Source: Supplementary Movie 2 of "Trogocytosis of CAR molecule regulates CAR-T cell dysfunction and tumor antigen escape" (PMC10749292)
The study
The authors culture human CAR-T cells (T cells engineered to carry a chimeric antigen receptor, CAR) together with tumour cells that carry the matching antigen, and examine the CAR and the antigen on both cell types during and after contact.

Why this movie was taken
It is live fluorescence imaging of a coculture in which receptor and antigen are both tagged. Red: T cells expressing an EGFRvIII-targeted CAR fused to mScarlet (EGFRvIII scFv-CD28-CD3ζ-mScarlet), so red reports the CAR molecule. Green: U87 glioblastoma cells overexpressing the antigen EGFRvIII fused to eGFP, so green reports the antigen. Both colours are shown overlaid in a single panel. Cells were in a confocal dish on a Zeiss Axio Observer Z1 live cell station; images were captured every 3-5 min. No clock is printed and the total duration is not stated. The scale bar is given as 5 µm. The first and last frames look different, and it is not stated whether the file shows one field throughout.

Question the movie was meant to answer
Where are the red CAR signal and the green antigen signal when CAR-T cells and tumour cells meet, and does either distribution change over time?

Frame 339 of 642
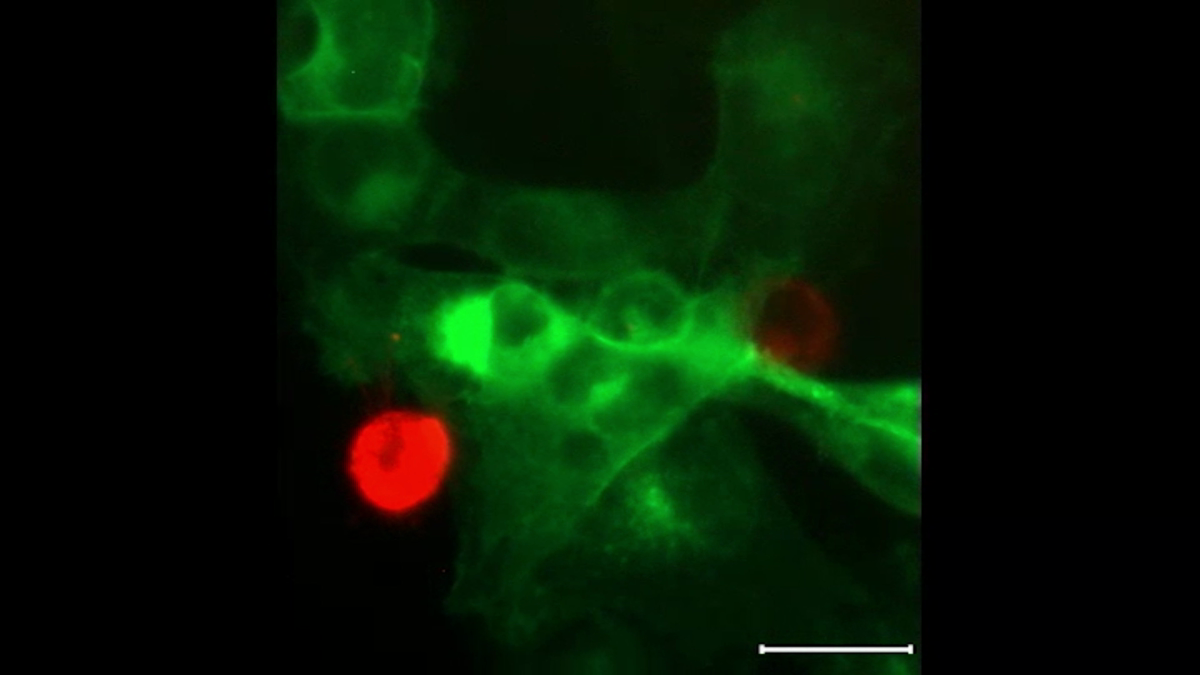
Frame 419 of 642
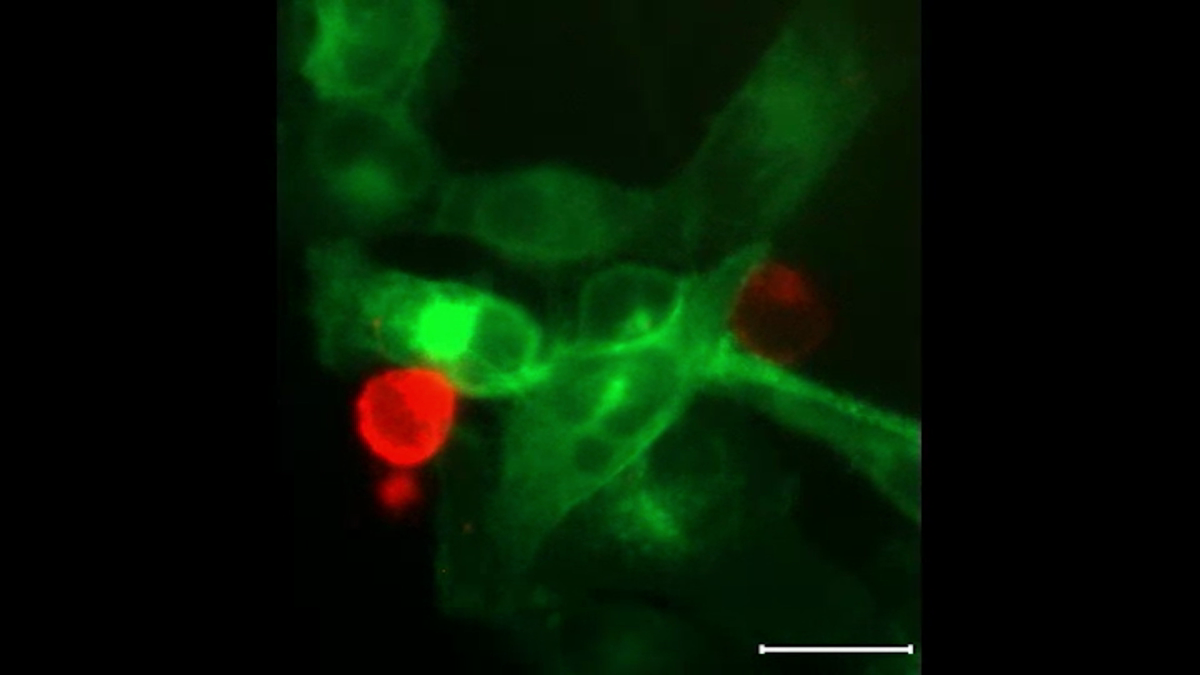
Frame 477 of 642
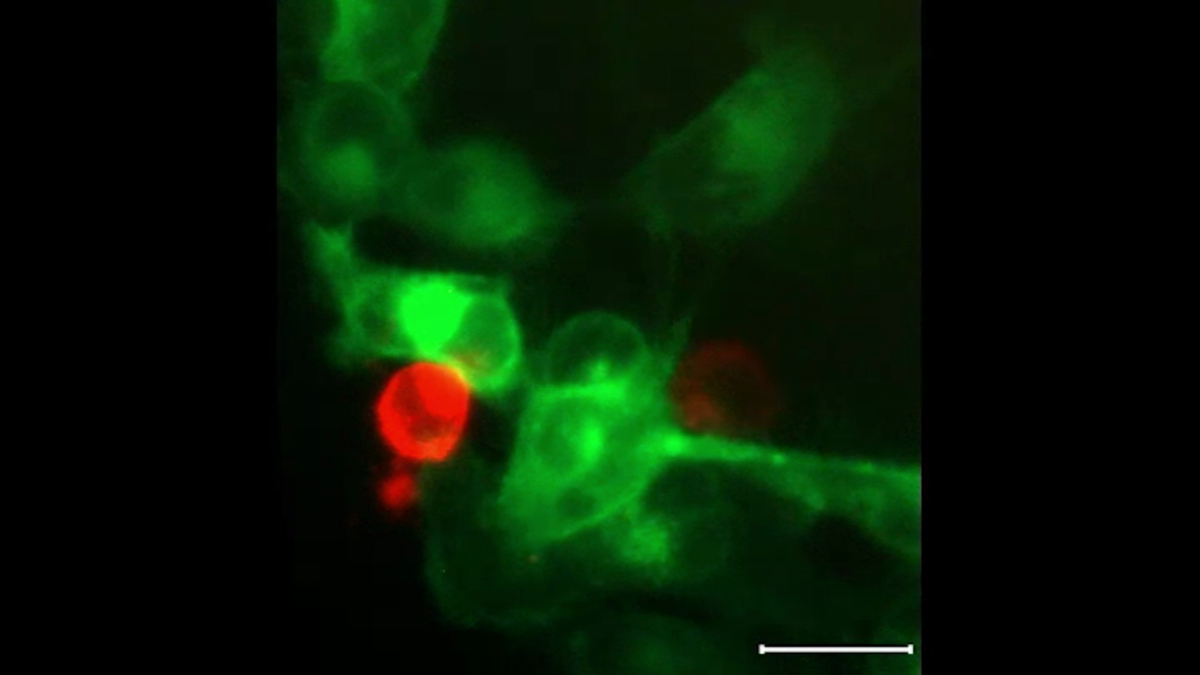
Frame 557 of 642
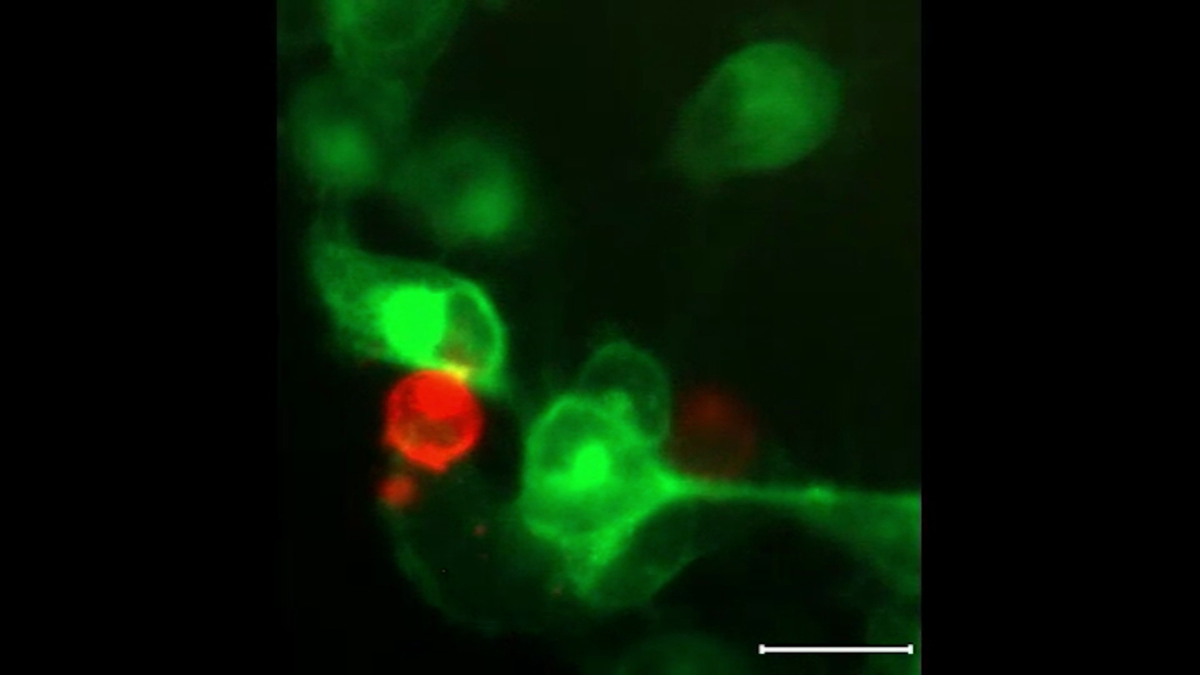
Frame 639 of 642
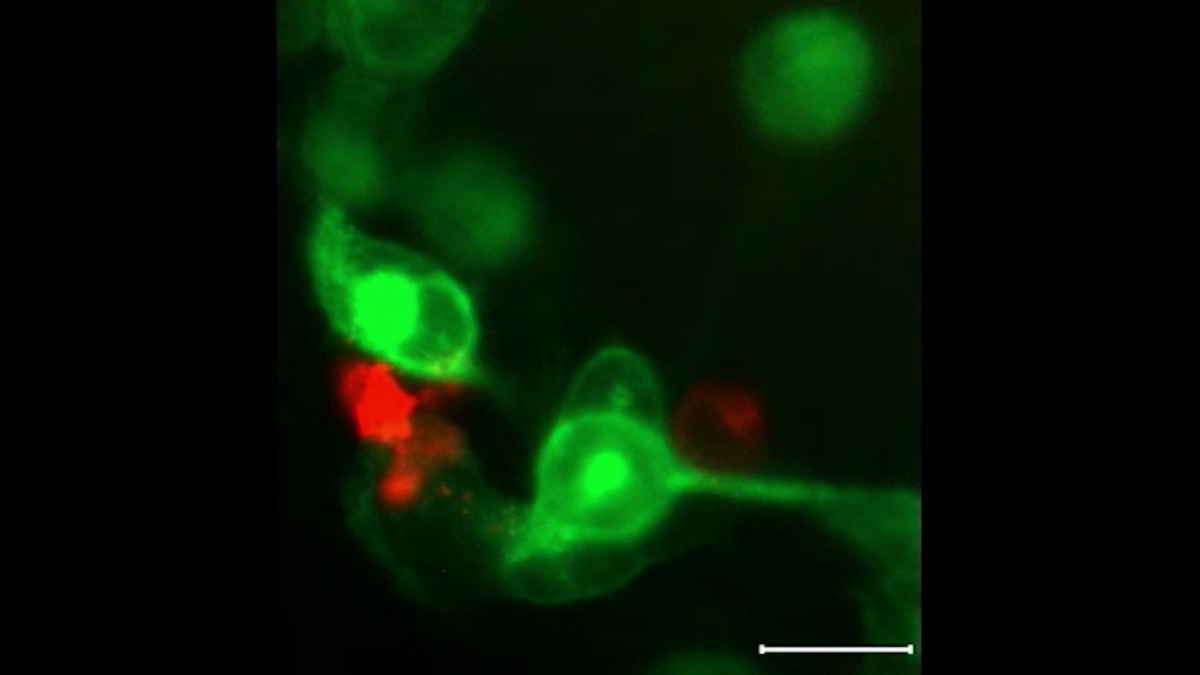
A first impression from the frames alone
Discrete CAR granules leave one T cell and travel inward across a neighbouring tumour cell. In the frames, single CAR specks appear beside the T cell's flank and move away over the dim tumour cell toward its antigen-rich interior. A second speck repeats the course, and about six are present late, some clustered with antigen. The first specks precede the T cell's collapse at 557-584, so early release does not depend on that breakup. Cells are known to transfer membrane proteins by trogocytosis or shed vesicles. I infer stepwise CAR-to-tumour transfer followed by inward transport, either on the surface (retrograde flow) or in endosomes.

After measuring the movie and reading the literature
One CAR speck moves inward over tumour cell
Small packets of a therapeutic T cell's receptor appear over a neighbouring tumour cell where the two touch, and one of the five specks followed then moves clearly inward for hours; the paper already reports the handover but the parts of it read here do not describe the inward movement.

What cannot be tested comes first. A single-plane widefield movie cannot say whether a red speck is on, in or above a tumour cell, and there is no antigen-negative or binding-dead control. The claim also needs directed rather than random movement. That test was run, and 1 of 5 followed specks passed clearly.

The specks are real. The movie holds about 107 true time points. Speck A appears at frame 385 beside the bright T cell, 11 px inside the dim tumour cell's edge. By frame 517 it has moved 161 px over a 204 px path (straightness 0.79, p<0.0001). It leaves the T cell behind (65 to 218 px) and nears the antigen-rich patch (208 to 113 px by frame 487) while the cell's free edge moves the other way. I chose the end at 517 after seeing the track; over A's whole life straightness is 0.46, p=0.005. A and B (frame 487) both precede the T cell's collapse at 557-584.

Against the claim: B leaves the T cell and ends by eye among antigen granules, but wanders (0.35, p=0.067). E and F, over other tumour cells, show no direction (p=0.77 and 0.33). C, over the upper-right tumour cell, is borderline (0.016 and 0.054 for two parts whose identity across frames 259-265 is uncertain) and its donor was not seen. Late specks mostly linger near the T-cell remnant. So 'a second speck repeats the course' holds only in part.

Two details change. A fixed red point in the area is a hot pixel. The specks arise not at a free flank but where a rim of the dim cell increasingly overlaps the T cell (lower-third green 10 to 46). Ordinary contact-dependent transfer is therefore the simplest origin.

The route is open. Surface retrograde flow and slow endosomal transport both fit, and overlap of colours cannot decide because the hot pixel shows similar false green. Debris above the cell remains possible (about 20%). The scale bar implies a 3.5 micron T cell, so no speeds are given. Movie S1 shows granules building up; direction there is untested.

The transfer itself is the paper's own claim (legend; Fig. 1d). Fig. S2c, the closest panel, was read only as a legend. The nearest opened precedent is T-cell receptor shed in ectosomes and taken deep into targets (PMC7614748). What is left as new is one live, directed CAR-speck track in one cell.

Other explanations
1. Surface retrograde flow (about 35%, a form of the best explanation). For: slow persistent drift of A away from an advancing edge. Against: B backtracks; green flow was not measured.
2. Endosomal transport (about 30%, a form of the best explanation). For: A and B end near antigen granules by eye, with dwell. Against: no marker; interval too long to see fast runs; colour overlap no better than the hot pixel.
3. T-cell debris above or below the tumour cell (about 20%). For: no z-information; wandering of B, E and F; T cell later disintegrates. Against: A and B precede breakup; A moves opposite to the edge. Almost no specks were detected over strictly dark areas after frame 200, but that area is small and shrinking, so this is weak.
4. Specks tied to the T cell by a thin fibre (about 7%). For: thin red projections exist. Against: A ends 218 px away, about two T-cell diameters, with no visible fibre.
5. Tumour autofluorescence, lysosomes or detection noise (about 8%). For: 8-9 detections over dim-green areas per 100 frames before frame 200; E and F sit over other tumour cells. Against: A and B emerge beside the T cell.

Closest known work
PMC7614748 (opened, selected passages), the nearest: CTLs shed activated TCR (CD3-zeta) in ectosomes at the synapse and targets take them up in often clathrin-coated invaginations reaching deep into the cell. Same: receptor passes from T cell to target and goes inward. Differs: native TCR, mainly fixed EM/immunofluorescence for fate. Left as new: one CAR speck followed live over many acquisitions moving centripetally.
PMC10749292 (source; opened): granular CAR transfer in this same movie. Differs: no motion described after transfer in the parts read.
PMC11967428 (opened, selected passages): breast cancer cells hold T-cell CD45 in intracellular spheres, some touching the nucleus. Differs: CD45, fixed cells, no route.
PMC6748831 (abstract only): TCR-bearing synaptic ectosomes.
PMC4468333 (abstract only): CD57 passes the opposite way.
PMC9252916, PMC9313125 (not opened).

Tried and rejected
First tracker for C locked on noise and B's points at 475 and 481 sat on the T-cell edge. A second linker lost A after two points (step limit too tight; p=0.87, meaningless), so A was relinked with a wider limit; E and F were not relinked, so their non-directed result rests on the tighter linker, and F may be truncated. The jump of C from (794,186) at 259 to (741,204) at 265 was not accepted as one particle. Distance of C to the green peak (129 to about 40 px) is weak because the peak position shifts and the frame-337 point may be another speck. Red-green overlap as evidence of CAR-antigen complexes was dropped. Antigen-patch distances for A after 487 were dropped. Debris as a drift control is weak during track A. On-cell versus off-cell speck density was not usable as a control. No speeds, because of the scale bar.

